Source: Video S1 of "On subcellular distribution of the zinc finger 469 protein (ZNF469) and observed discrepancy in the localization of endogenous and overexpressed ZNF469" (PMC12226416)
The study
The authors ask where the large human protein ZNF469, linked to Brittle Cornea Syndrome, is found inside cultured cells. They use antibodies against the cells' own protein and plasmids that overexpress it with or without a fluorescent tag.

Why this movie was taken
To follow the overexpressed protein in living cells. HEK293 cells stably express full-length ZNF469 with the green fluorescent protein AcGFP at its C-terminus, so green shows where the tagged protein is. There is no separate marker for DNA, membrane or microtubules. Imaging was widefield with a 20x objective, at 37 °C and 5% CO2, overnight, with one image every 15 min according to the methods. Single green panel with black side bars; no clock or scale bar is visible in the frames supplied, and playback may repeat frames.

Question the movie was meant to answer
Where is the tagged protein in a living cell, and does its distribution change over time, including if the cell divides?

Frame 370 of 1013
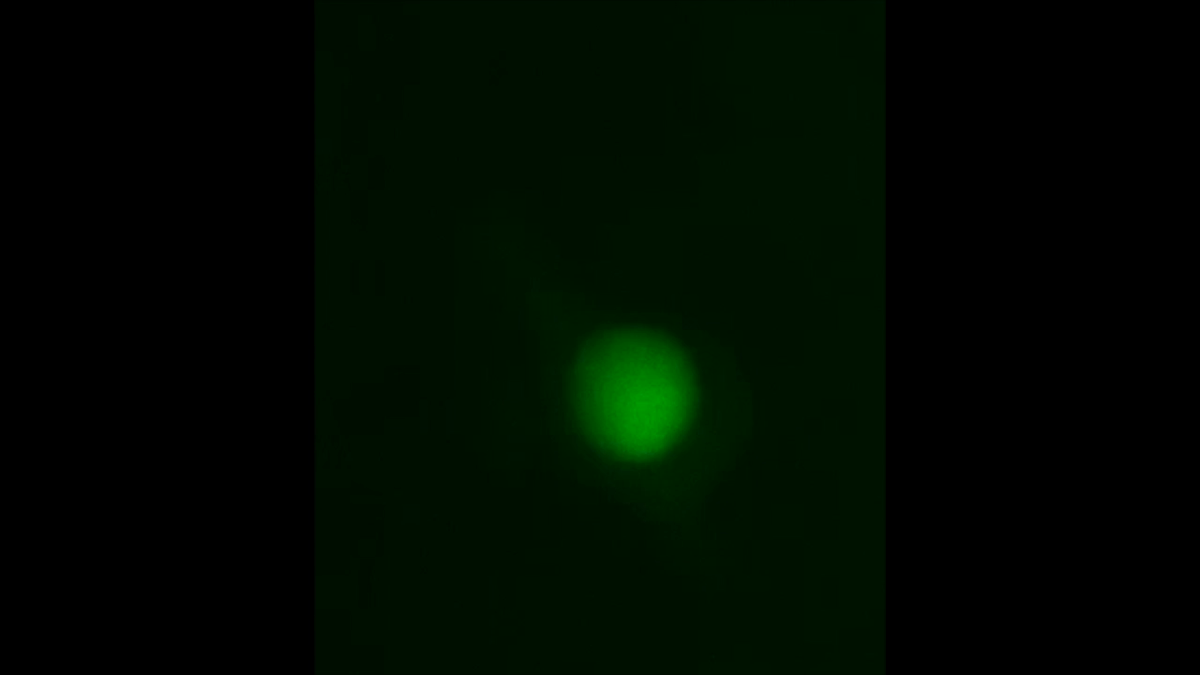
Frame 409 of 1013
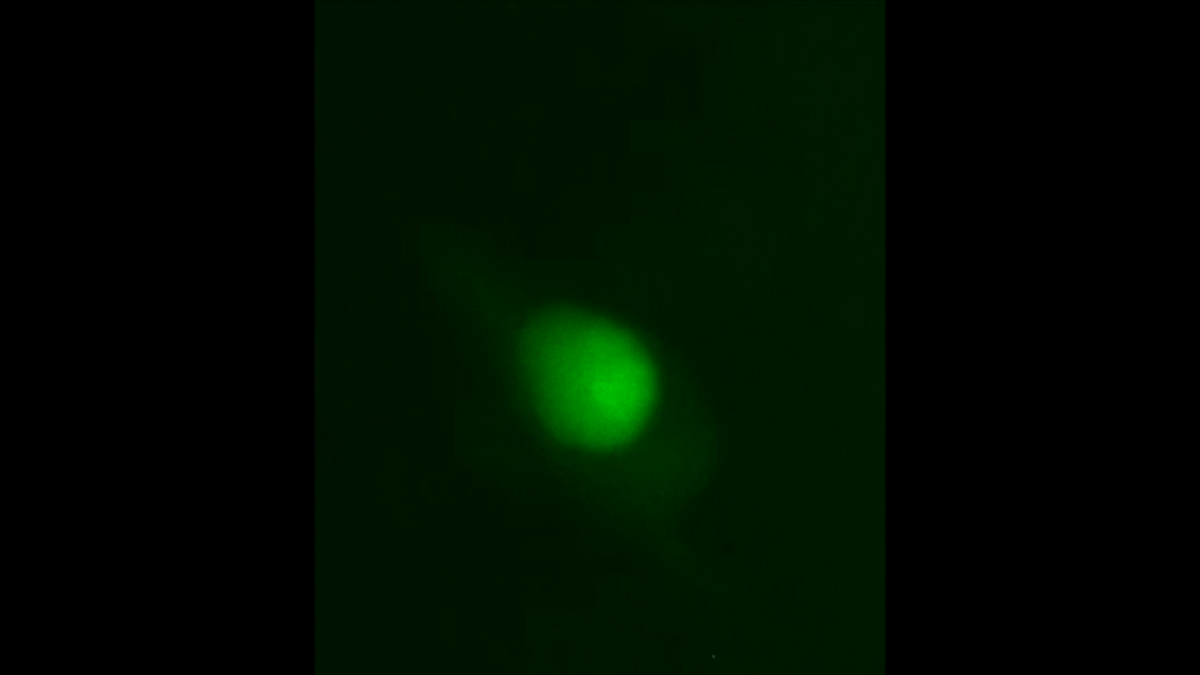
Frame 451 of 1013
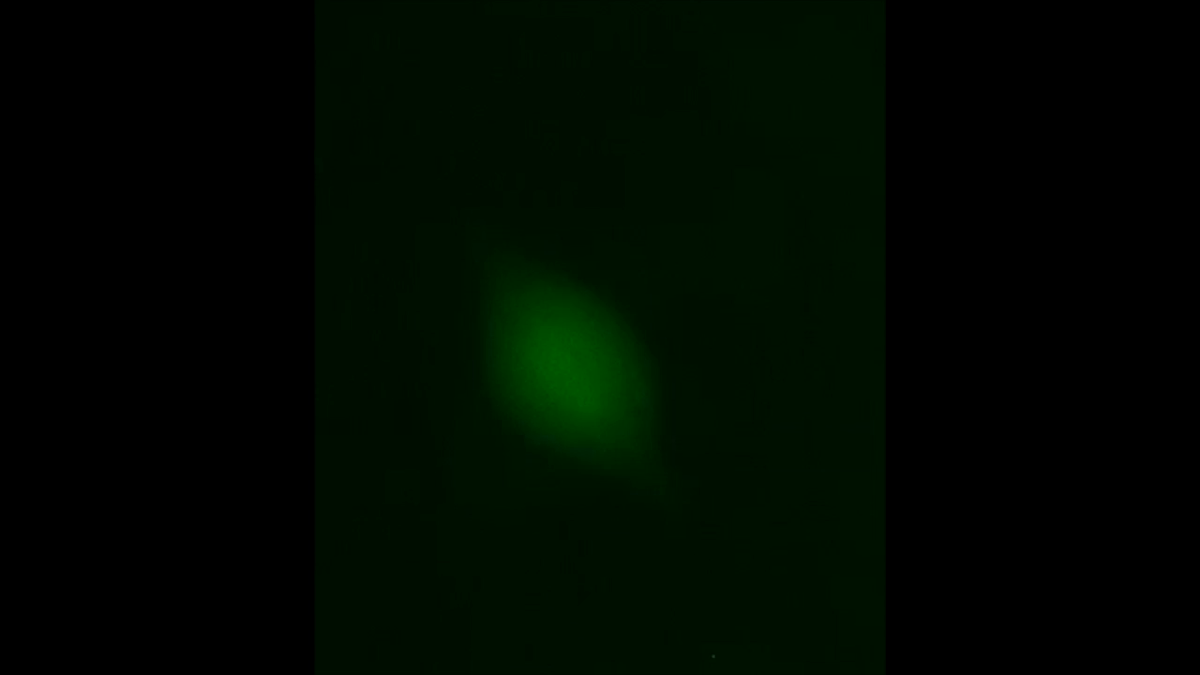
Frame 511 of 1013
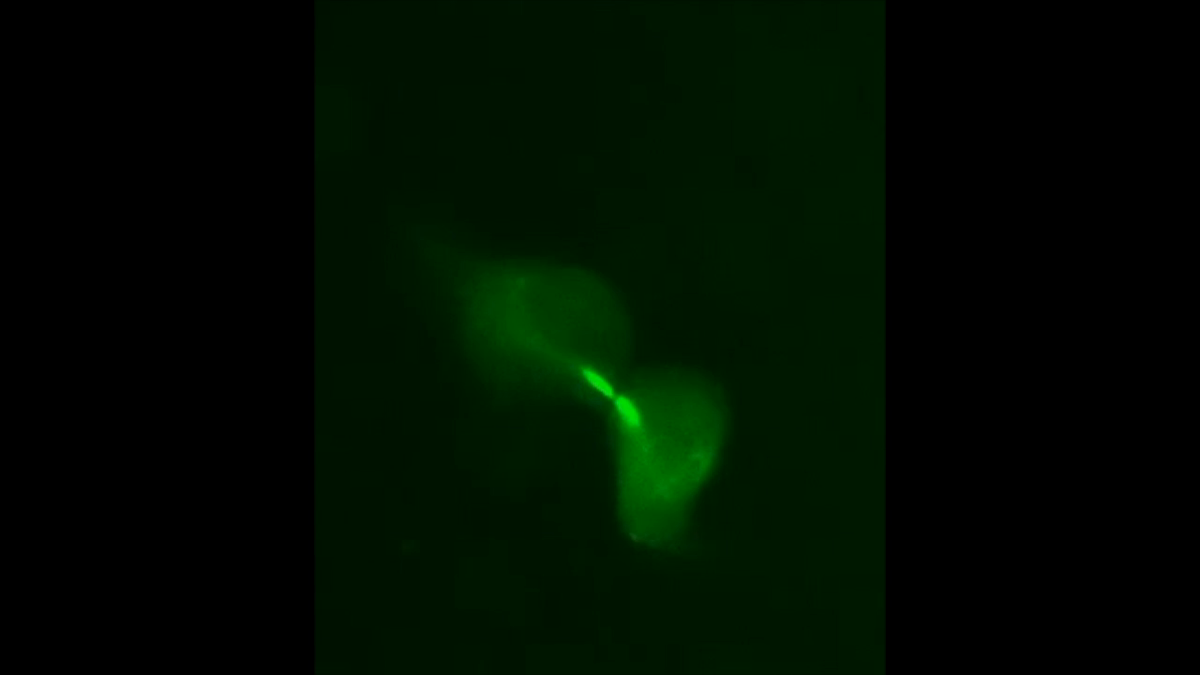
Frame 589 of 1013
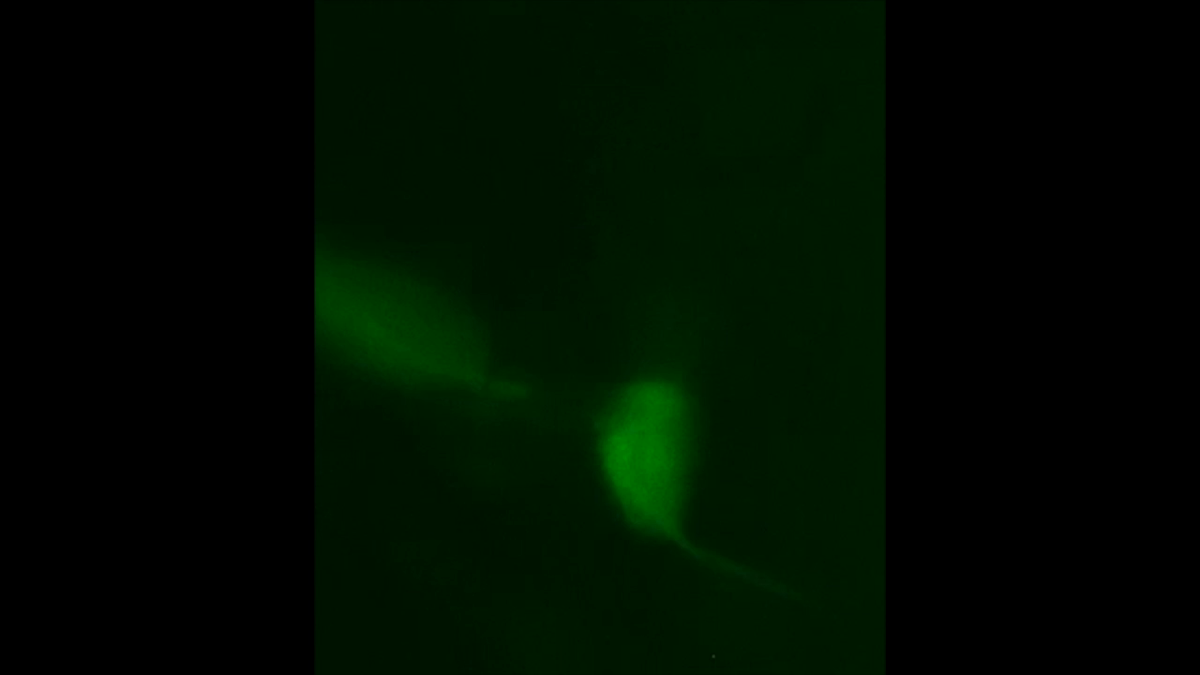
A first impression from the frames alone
The midbody centre lacks the tag, which points to arm binding. Seen: a narrow dark gap separates the bars at 495-523 and widens by 552. Known: in fixed cells a central gap can come from poor antibody access, which cannot apply to a fused fluorescent protein. PRC1 and centralspindlin concentrate in the overlap zone, whereas Aurora B flanks it. Inference: ZNF469 probably follows flanking microtubules or an arm-type partner, and the dense overlap zone excludes it. This narrows the candidate partners.

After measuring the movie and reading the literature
Tagged ZNF469 flanks the dividing bridge's centre
In the one cell division filmed, overproduced ZNF469 fused to a green tag lies as two bars along the last bridge between the daughter cells and is reduced in a narrow zone, roughly 1 µm long, between the bars; why it is reduced there is untested.

What is untested comes first. This is one bridge in one HEK293 cell overexpressing ZNF469-AcGFP, without tubulin, core, membrane or DNA markers, and without an inert microtubule-binding GFP control. The other movie contains no bridge in any of its 78 stills. The cause of the gap and any binding partner therefore remain untested.

What is seen: the interval contains five real images, each held for about twenty frames. All five show two bars with a dip between them, 34-261 times background SD. In the one bright, almost unclipped image (543), the dip falls to 15-18% of the bars over 12.5 px, about 1.4 µm if the rounded cell is 18-20 µm wide. An empty gap near 1 µm, blurred, reproduces this; a uniform rod does not. At NA 0.45 some residual tag could remain.

The widening is not established. The first two images are clipped, and clipping 543 equally cuts its gap from 13.5 to 4.5 px. Against this, fixed-level widths do increase (2.5-6 to 17-20 px), but the bars also dim. From 543 on, spacing is 31.6, 31.7 and 32.4 px while the pair moves 46 and 17 px toward one daughter. The pair and gap thus behave as one structure, most simply arms around a Flemming body, and not as a cut. Furrow narrowing probably contributes at 503, and a thin neck later is unlikely but not excluded.

On interpretation, the reader is right that a fused fluorophore removes antibody access as the cause. It leaves bulk exclusion of a protein near 400 kDa, lattice preference, or condensate wetting, which the authors raise. An Aurora B-type partner goes beyond the data: septin 2 also flanks the centre and can later occupy it. In the single pair with tubulin (S5C), tubulin continues inward without the tag, so the core alone does not explain the tag-free zone there.

The paper calls this midbody staining, and both of its late tagged pairs (S5C, S5D) display a gap, undescribed in the passages read; one has a DAPI spot beside it. Endogenous protein in dividing cells forms cytoplasmic foci, so overexpression may create the pattern. Figs 2, 5 and 6 show no bridge.

Ring, core and arms are known midbody anatomy, and Kaiso, a zinc-finger protein, was reported with an unstained division plane. What is left is a live example, n=1, of a pattern already visible in the paper's fixed cells. Confocal profiles with MKLP1, Aurora B and tubulin, plus an inert microtubule-binding GFP fusion of similar size, would decide the cause.

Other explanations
Rivals about where the dip comes from:
1. Thin neck with ordinary tag density: about 0.10 for 543-583. The model needs a neck of about 0.25-0.33 arm diameter to give 0.15-0.18; established anatomy has the late midbody centre bulging. Not testable without a membrane marker. At 503 the bundle does narrow (27 to 15.5 px), so geometry probably contributes there.
2. Abscission or breakage at the gap: about 0.04. Against: constant spacing while travelling with one daughter.
3. DNA or other cargo in the gap: about 0.06. For: a DAPI-positive spot in or beside the gap in the 1 HeLa pair of S5D. No DNA channel in the movie.
4. Focus, clipping or compression making the gap: about 0.03. Against: 34-261 SD, and gaps in confocal images. Clipping does affect the apparent width.
5. Remaining, other: about 0.02.
Mechanisms, given arm location (all untested, so these are judgements): bulk or phase exclusion of a very large, disordered, overexpressed protein, about 0.5 (authors raise condensate 'wetting'); microtubule-lattice preference, about 0.3; a specific arm partner such as Aurora B/CPC or MKLP2, about 0.2, with S5C somewhat against it.

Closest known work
Nearest: PMC12226416 (source, opened): same construct; S5C/D already show the gap in fixed cells without describing it. Left as new: only that the gap is present in one live bridge, with its depth and its constant bar spacing.
PMC2821401 (Kaiso, opened by passages): zinc-finger repressor on spindle and midbody with 'a region in the division plane unstained', ascribed to antibody inaccessibility; a GFP-Kaiso fragment is at the HEK293 midbody. Differs: other protein, fixed; figures not viewed, so whether the GFP fragment has a gap is unknown.
PMC9656288 (opened by passages): maps ring, core and arms; AURKB and KIF20A on arms, KIF23 in core; live GFP lines. Different proteins.
PMC4821246 (opened by passages): CPC on arms, KIF23 and CIT-K at the ring or dark region. Different proteins.
PMC10341793 (opened by passages): septin 2, also as EGFP fusion, can flank or occupy the centre, so flanking does not identify a partner.
PMC13121839 (opened by passages): uses the midbody gap in acetylated tubulin staining as a routine landmark.
PMC3144208 (NcoA4, opened by passages): nuclear coactivator on spindle and midbody; no gap described in passages read.

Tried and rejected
Real widening: not supported, since clipping alone reproduces the apparent change, though the fixed-level widths do increase, so it is not excluded. Abscission at the gap: rejected on constant spacing. No tag deficit: a uniform rod gives no dip (ratio 1.0). Noise: rejected. Width inside the gap at 543-583: discarded, too near background. Live GFP-tubulin comparison: two searches and one paper (no match) gave no direct test. Second live bridge: none in all 78 stills of Video S2.

